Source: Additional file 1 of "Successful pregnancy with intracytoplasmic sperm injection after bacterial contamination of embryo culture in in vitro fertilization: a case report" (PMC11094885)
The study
The authors report two consecutive treatment cycles of one infertile couple (a 36-year-old woman and a 37-year-old man; tubal factor and reduced sperm motility). The first cycle used conventional in vitro fertilization; the second used intracytoplasmic sperm injection (ICSI), in which a single sperm is injected into each oocyte.

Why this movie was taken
It comes from the second cycle. Sperm had been isolated by density gradient centrifugation. After injection, oocytes were cultured in an Embryoslide+ dish inside an Embryoscope+ time-lapse incubator, which allows morphology to be followed without taking the dish out. One injected human oocyte is shown in a single panel labelled Well 1, in greyscale transmitted light, with no stain or fluorescent marker. The printed clock runs from 0.3 h to 14.9 h over 79 frames, about 11 min per frame on average if evenly spaced; the paper does not state what the clock's zero is. No scale bar is given.

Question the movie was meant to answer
How do the appearance of the injected oocyte and of the medium around it change, if at all, during the first hours of culture, and when and where?

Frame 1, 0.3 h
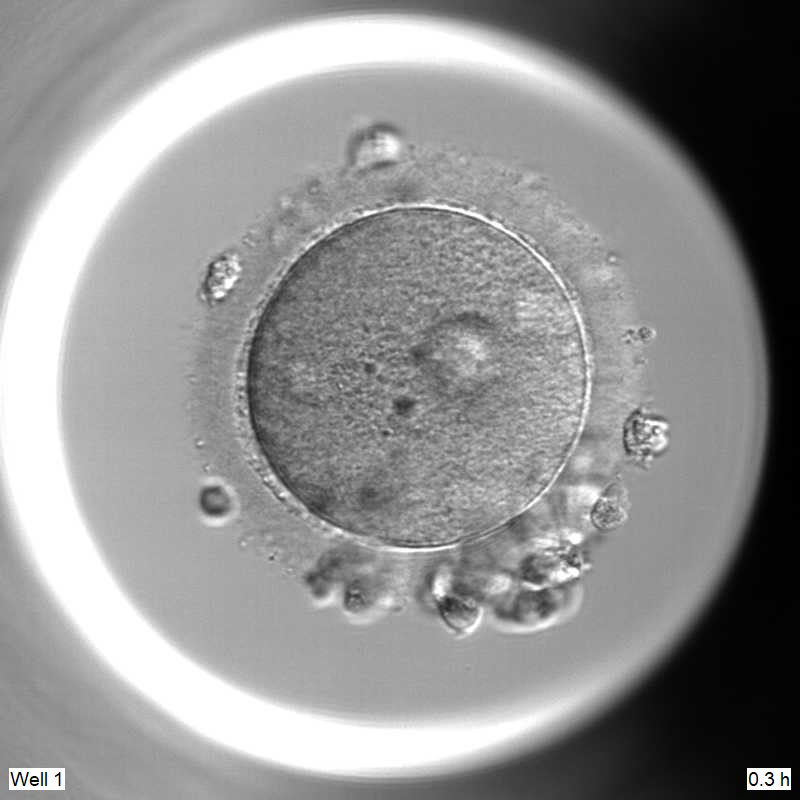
This is a human oocyte soon after ICSI, a large cell sealed inside its zona pellucida, the glycoprotein coat that forms the broad, finely textured band around it. Injection carries the sperm past the zona and oolemma. From other work, sperm PLCζ then triggers calcium oscillations that release cortical granules and restart meiosis II; the second polar body leaves about 3 h after ICSI on average (PMC10794723), and two pronuclei form several hours later. The movie can test whether this oocyte follows that course, and whether the surrounding medium stays clean.

At 0.3 h the oocyte looks intact and not visibly activated: its membrane is smooth and round, its cytoplasm evenly granular with a few dark inclusions (probably lipid or lipofuscin bodies), and no pronuclei are present. The oolemma lies against the zona beside the main group of attached cells, but on the far side a narrow perivitelline space, up to about 4% of the oocyte's diameter, already holds a thin, beaded strip of granules. Perivitelline granules also occur in uninfected oocytes, where lipid droplets or cell remnants can form them (PMC10718558), so this strip could be harmless material or microbes. I cannot identify the sperm or a polar body with confidence; the blurred rounded feature over the cytoplasm could be a polar body or cumulus cell above or below focus, or a vacuole or organelle cluster within. Residual cumulus-corona cells cling to the outer zona, mostly in one cluster, showing that denudation was incomplete. The medium beyond them is clear, so it gives a clean baseline.

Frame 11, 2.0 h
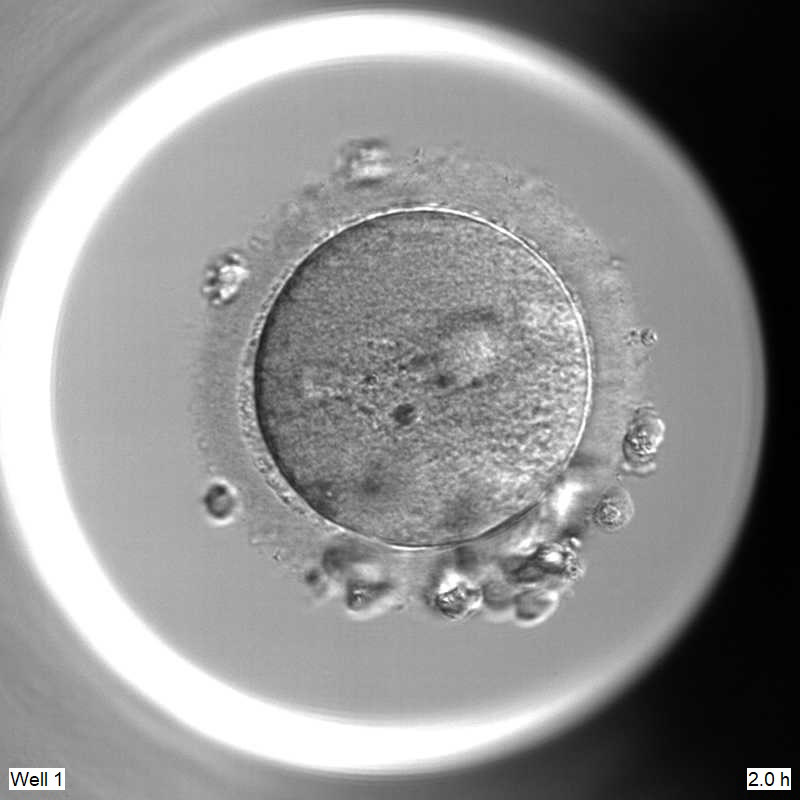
The oocyte draws back slightly from the zona, and a strip of granules occupies the space it leaves; no second polar body or pronuclei are identifiable yet. Its diameter falls by about 1.5%, and nearly all the retreat is on the side away from the cumulus cluster, where the inner face of the zona stays put. The beaded strip there was present from the start and now lies in a slightly wider space, its texture little changed. Normal cortical contraction after activation could do this, as could fluid or particles accumulating under the zona, and I cannot yet separate them. Next to the cluster the oocyte's margin gradually flattens, with a dark edge that persists to 2.0 h; slight rotation or pressure on the zona could produce that. Small dark inclusions shift within the granular cytoplasm, and the blurred rounded feature loses definition, which still does not settle its identity.

The attached cumulus cells change more. Several repeatedly alter their outline and form blebs, while one teardrop-shaped cell rounds up, leaving a clear rim around its granular centre. Weakened attachment after denudation, or early apoptosis, probably explains this. The medium stays essentially clear, so the remodelling cells have not visibly filled it with debris.

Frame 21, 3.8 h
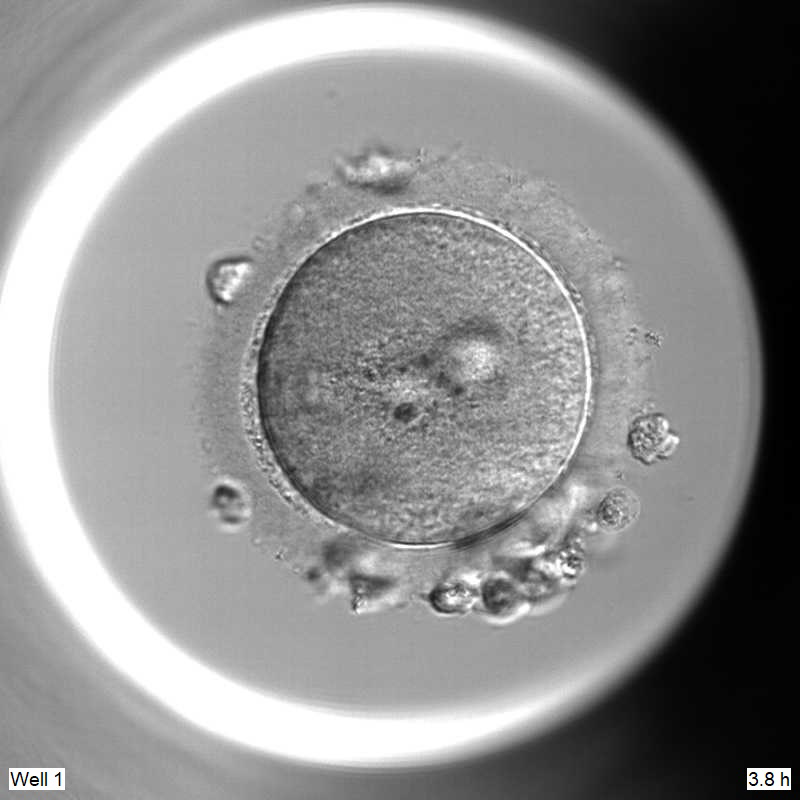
Granules between the oocyte and its zona become more distinct, while the oocyte itself shows no clear sign of completing meiosis. On the side away from the cumulus cluster the oocyte continues to draw back, and the perivitelline space reaches about 6% of the oocyte's diameter. From about 3.5 h the strip within it grows more contrasted, with separate dark particles standing out by 3.8 h. This could be microbes beginning to multiply, or cortical granule exudate and cytoplasmic fragments collecting there; the particles are too small to identify.

I see no definite second polar body or pronuclei by 3.8 h. A small pale patch appears beside the dark inclusion by 2.9 h, too ill-defined to call a pronucleus. The margin beside the cluster stays flattened, and the dark edge there becomes a layered sliver between oolemma and zona, which could be early polar body extrusion, a compressed polar body or a membrane fold seen obliquely. The blurred rounded feature regains definition, so its earlier fading was probably a small focal or rotational change.

The cumulus cells remain active. The cell beside the cluster repeatedly switches lobes, ending as a knobbly clump, while another alternates between beaded and smooth outlines. Such reversible blebbing suggests working actomyosin in living cells, though early apoptosis remains possible. The medium stays mostly clear, with isolated specks at different places in successive frames.

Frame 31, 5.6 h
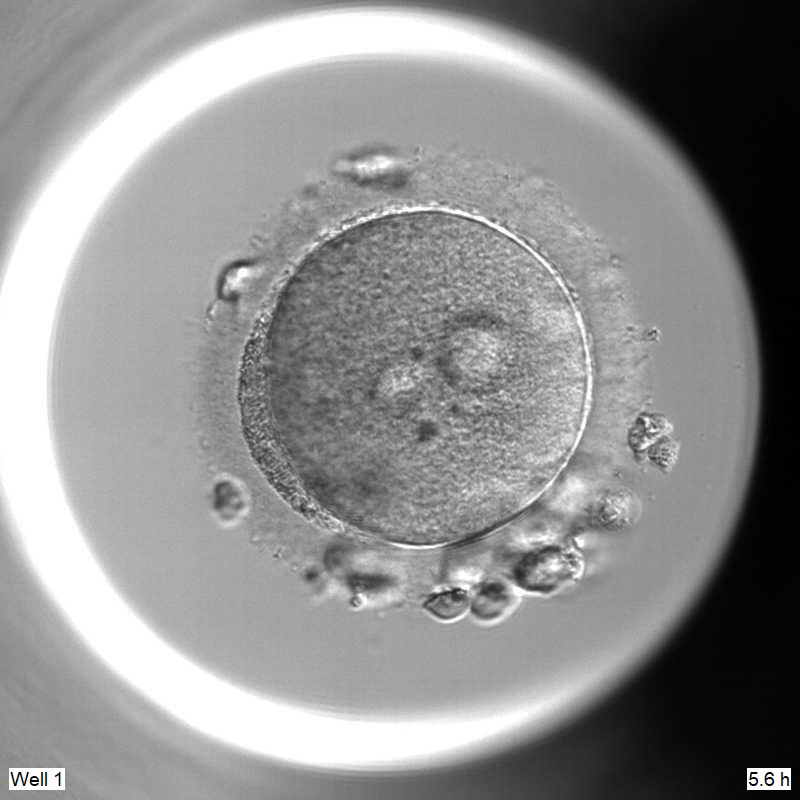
Granular material is accumulating between the oolemma and zona, and the oocyte gives way to it. On the side away from the cumulus cluster, the granular strip thickens from about 6% of the oocyte's diameter at 3.8 h to about 11% at 5.6 h, becoming a packed crescent that indents the adjacent oocyte margin. At first the inner face of the zona hardly moves, so the space is gained at the oocyte's expense. Sustained growth in an enclosed space suggests multiplying microbes, possibly carried in at injection; cortical granule exudate or cytoplasmic fragments remain possible but would not be expected to keep increasing for hours. Separate granules can be made out before they pack together, but not their shape. The medium outside stays largely clear.

Within the oocyte, the small pale area near the dark inclusion becomes more distinct from about 4.7 h. It could be an early pronucleus or organelle-free cytoplasm; the larger rounded feature predates it and is probably not a newly formed pronucleus. The layered sliver near the cluster thins, weakening the polar-body reading. Cumulus cells keep reshaping, and the outlying clump resolves into two lobes.

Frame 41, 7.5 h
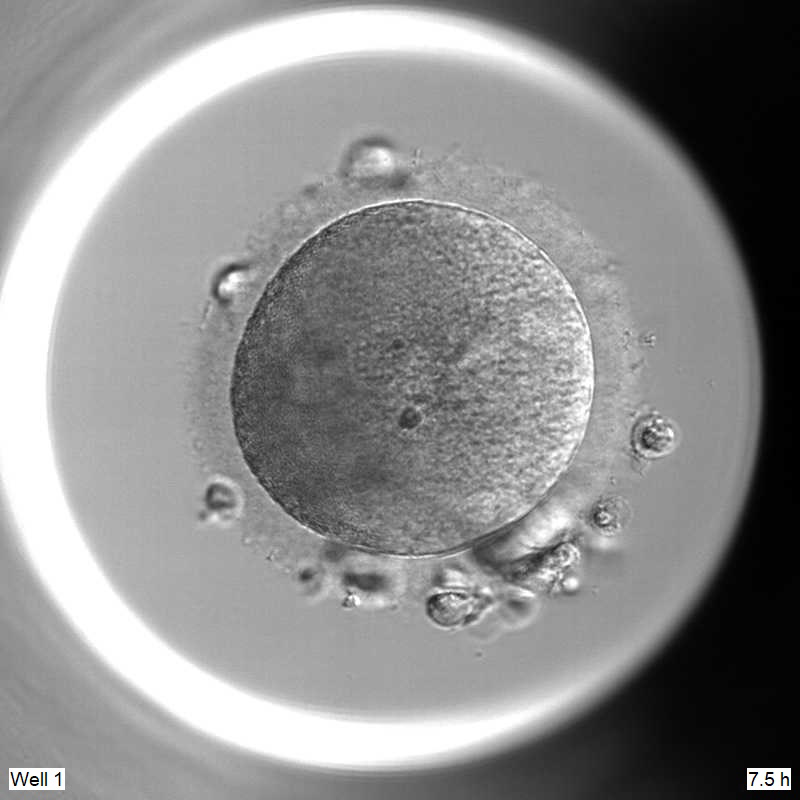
The granular material spreads from its crescent along the inside of the zona and over the adjacent half of the oocyte, which best fits microbes multiplying in an enclosed space. The crescent broadens until about 6.2 h; its border with the oocyte then blurs, and by 7.5 h fine granularity follows roughly half of the margin and darkens that side. The opposite margin keeps the coarser texture of cytoplasm, so the material has not visibly surrounded the oocyte. The sharp circle now visible on the crescent side is probably the inner zona surface rather than the oolemma. The zona begins to bulge there from about 6 h and then widens slightly as a whole, suggesting that the contents press outward. Oocyte lysis could also erase the oolemma, and I cannot separate the two here.

Both pale areas fade after 6.2 h while the dark inclusion stays sharp, so defocus alone is unlikely. Scattering by the overlying granules or cytoplasmic breakdown would explain this; neither area proves to be a pronucleus.

The medium outside stays clear except for a few specks, so growth is largely confined within the zona. Cumulus cells still remodel, and the two-lobed clump becomes a rounded cell with a clear rim.

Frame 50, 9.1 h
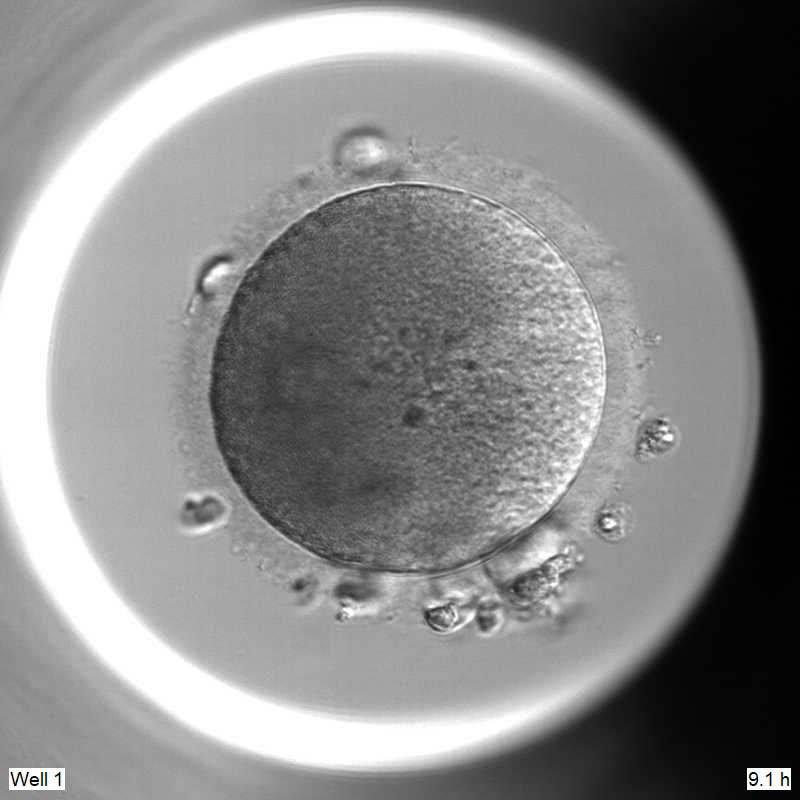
The zona is now being stretched from within, probably by rising pressure as its contents increase. The enclosed sphere grows steadily, about 9% in diameter by 9.1 h, or roughly 30% in volume if spherical. The zona thins slightly and carries its attached cells outward, so this is real expansion rather than a focal change, and the margin flattened beside the cumulus cluster rounds out. Continued microbial multiplication is the likeliest driver, probably with water drawn in by metabolites or released cytoplasm; osmotic swelling of a dying oocyte alone could also contribute.

Fine, dark granularity spreads inward from the side of the original crescent and blurs the cytoplasm there. Small inclusions near the centre appear and fade, while the large one persists but softens. I still cannot trace a separate oolemma, so whether the oocyte has lysed stays open; no pronuclei are identifiable.

The zona shows no breach and the medium remains clear, so the contents are still contained. Cumulus cells keep reshaping, one becoming bilobed.

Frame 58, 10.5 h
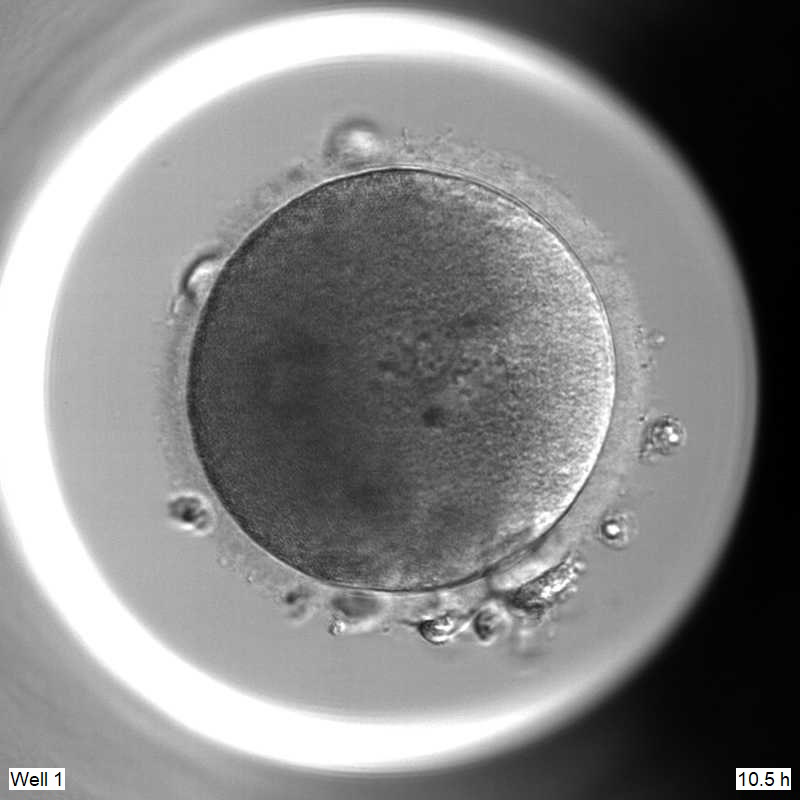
Expansion inside the zona continues without slowing, and its uneven pattern suggests that new material is accumulating mainly on the side of the original crescent. The enclosed sphere gains about another 8% in diameter (roughly a quarter in volume if spherical). Meanwhile the dark inclusion and the cluster of granules near it drift steadily away from the crescent side, even as the zona wall there moves the opposite way. Multiplying microbes pushing the oocyte remnant aside would explain this better than uniform osmotic swelling, although rotation could contribute.

Coarse cytoplasmic texture gives way to finer granularity toward the far margin, probably as microbes spread or cytoplasm breaks down. I still see no distinct oolemma or pronuclei; the pale patch beside the inclusion is too ill-defined to call one.

The zona thins further but shows no breach, and the medium stays clear apart from rare specks. Cumulus cells are carried outward and still remodel: one at the cluster inflates a large clear bleb at 9.8 h that is gone by 10.0 h.

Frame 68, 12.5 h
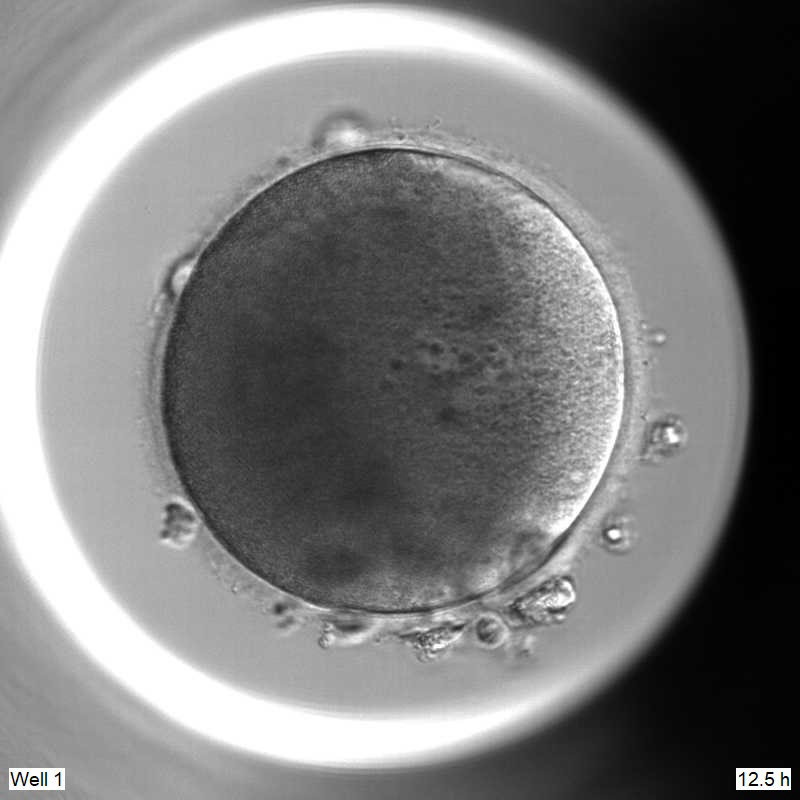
The sphere inside the zona keeps swelling, gaining volume at an almost constant rate. Its diameter grows another 9% in 2 h, a slower proportional rise than the 8-9% of the previous 1.4 h, yet in both periods the contents add roughly half the original oocyte's volume each hour if the sphere is round. Unrestricted microbial growth should accelerate, so something may be limiting it: crowding, nutrients reaching it through the zona, or the stretched wall itself. The zona is now about half its starting thickness.

Once drift of the dish is allowed for, the wall on the original crescent side and the wall opposite now move outward by similar amounts, and the side beside the cumulus cluster moves farthest. The dark inclusion still shifts away from the crescent side relative to the sphere's centre, which fits microbes displacing the oocyte remnant, although rotation could contribute. The inclusion softens while nearby granules resolve into separate dark bodies, probably organelles or lipid clumping in degenerating cytoplasm. No oolemma or pronuclei are identifiable.

The zona shows no breach and the medium stays clear apart from rare specks. Cumulus cells still remodel, one turning from a compact clump into a multilobed cell.

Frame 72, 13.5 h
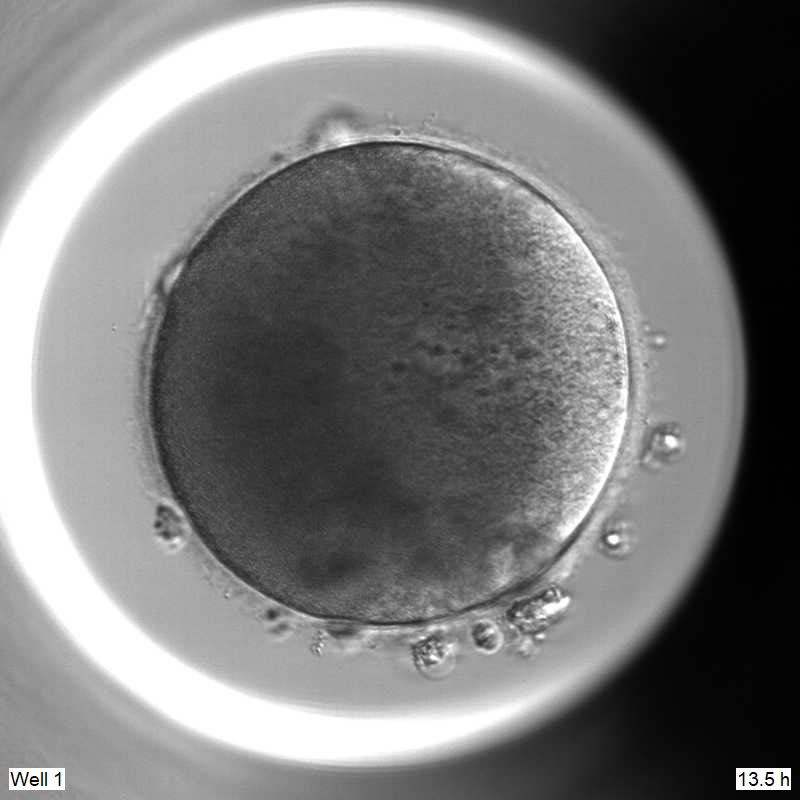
The enclosed sphere keeps expanding at close to its recent rate, so the stretched zona has not yet stopped it. Diameter grows about 4% in 1 h (roughly 11% in volume if spherical), on all sides once dish drift is allowed for. Continued microbial growth with water uptake remains the likeliest driver, although swelling of lysed cytoplasm could contribute.

Inside, the oocyte's largest landmark is fading: the dark inclusion loses nearly half its contrast between 12.5 and 13.5 h. The smaller dark bodies beside it stay distinct and move little relative to the sphere's centre, so general loss of focus is unlikely and the inclusion is more probably moving out of the focal plane, being covered by scattering material, or breaking down. The crescent side is dense and finely granular, while the opposite margin keeps a coarser texture, so some oocyte remnant may survive there. No pronuclei or oolemma can be identified.

The thin zona shows no breach, and the medium stays clear apart from transient specks. A spindle-shaped cumulus cell rounds up between 13.0 and 13.2 h, leaving a clear rim around its granular centre, possibly as its attachment gives way on the stretching zona.

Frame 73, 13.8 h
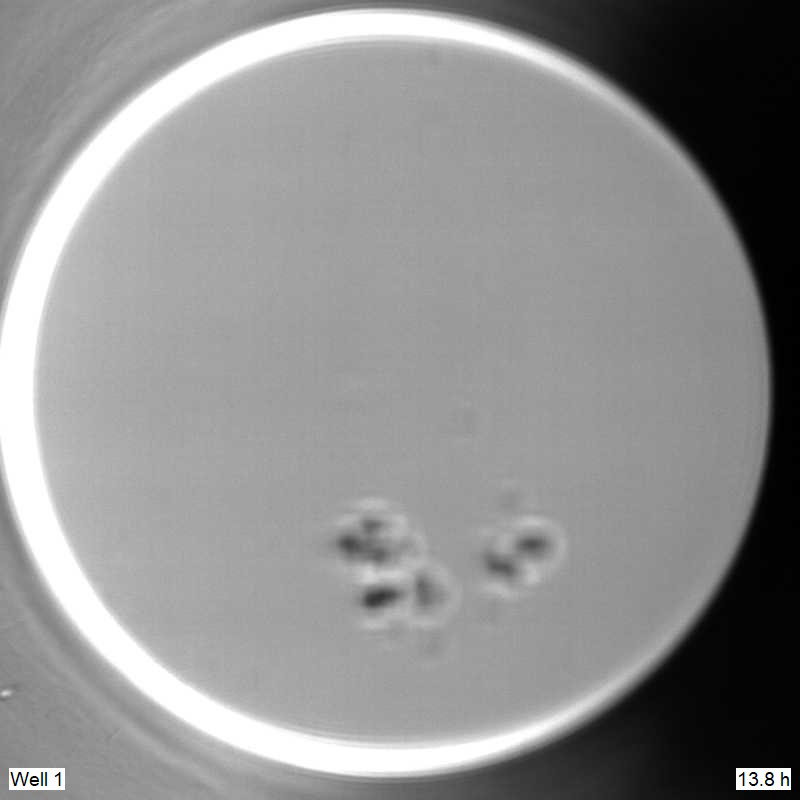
The oocyte and its zona are gone from the well by 13.8 h, and removal from the dish explains this better than rupture. At 13.5 h the swollen sphere had a continuous wall. One frame later there is no collapsed zona, no spilled cytoplasm and no cloud of granules, and the medium looks clear. The thinned zona could have burst under internal pressure, but it should then have left a torn shell and turbid medium. The well has also jumped sideways and changed focus, as expected if the dish was handled, yet such a large, dark body would still cast a blurred shadow. An embryologist probably lifted it out, perhaps on seeing the abnormal swelling or for a fertilization check.

The study's companion movie supports this: it shows a dense sphere away from any such well, with bacteria spilling as a plume of individually visible, moving particles after its zona was opened. If that is this oocyte, as its title implies, the zona left the well intact and packed with bacteria.

A few small clumps remain, probably cumulus cells stripped from the zona during handling. They are too blurred to judge whether they are still alive. No pronuclei were identified before the oocyte disappeared.

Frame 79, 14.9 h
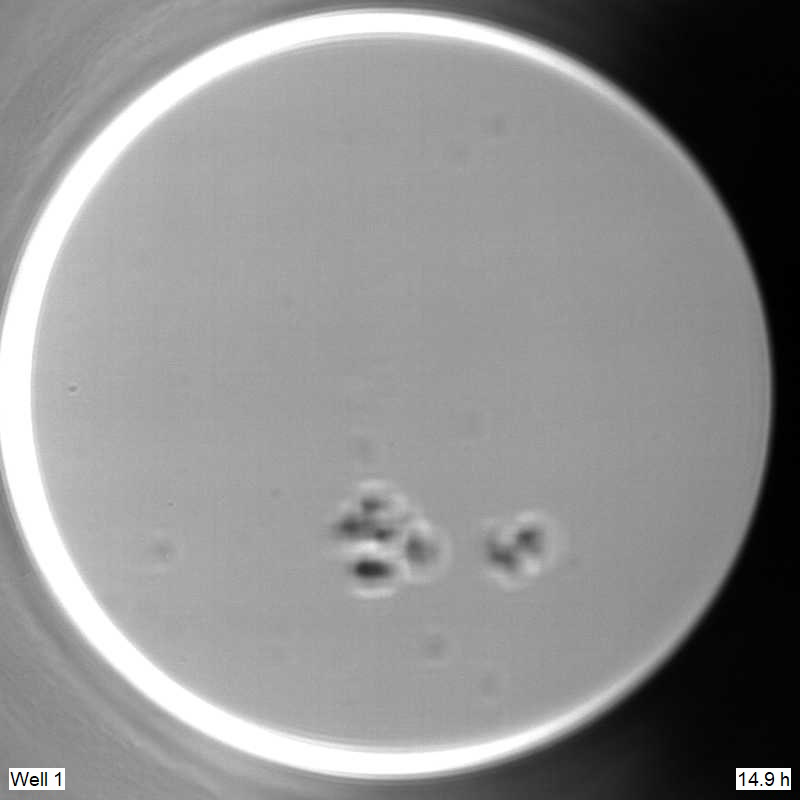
The oocyte does not return, and the well shows no outgrowth of the kind that filled its zona. No torn zona or cytoplasm comes into view by 14.9 h, and the medium does not cloud. This modestly strengthens removal of an unbroken zona over rupture, although about an hour is short and the focal plane could miss growth on the well floor.

The leftover cumulus cells settle quickly, then hardly change. One cell at the edge of the main clump shifts toward its neighbours by 14.0 h, and the clump tightens slightly; passive settling or residual adhesion could do this. Their outlines then stay nearly fixed, unlike the earlier blebbing, so they may be dying or simply too blurred to show it.

Slightly more faint specks are scattered about by 14.9 h, some persisting between frames. They could be cell fragments, stray sperm or microbes, so low-level contamination is not excluded. Fertilization was never demonstrated.

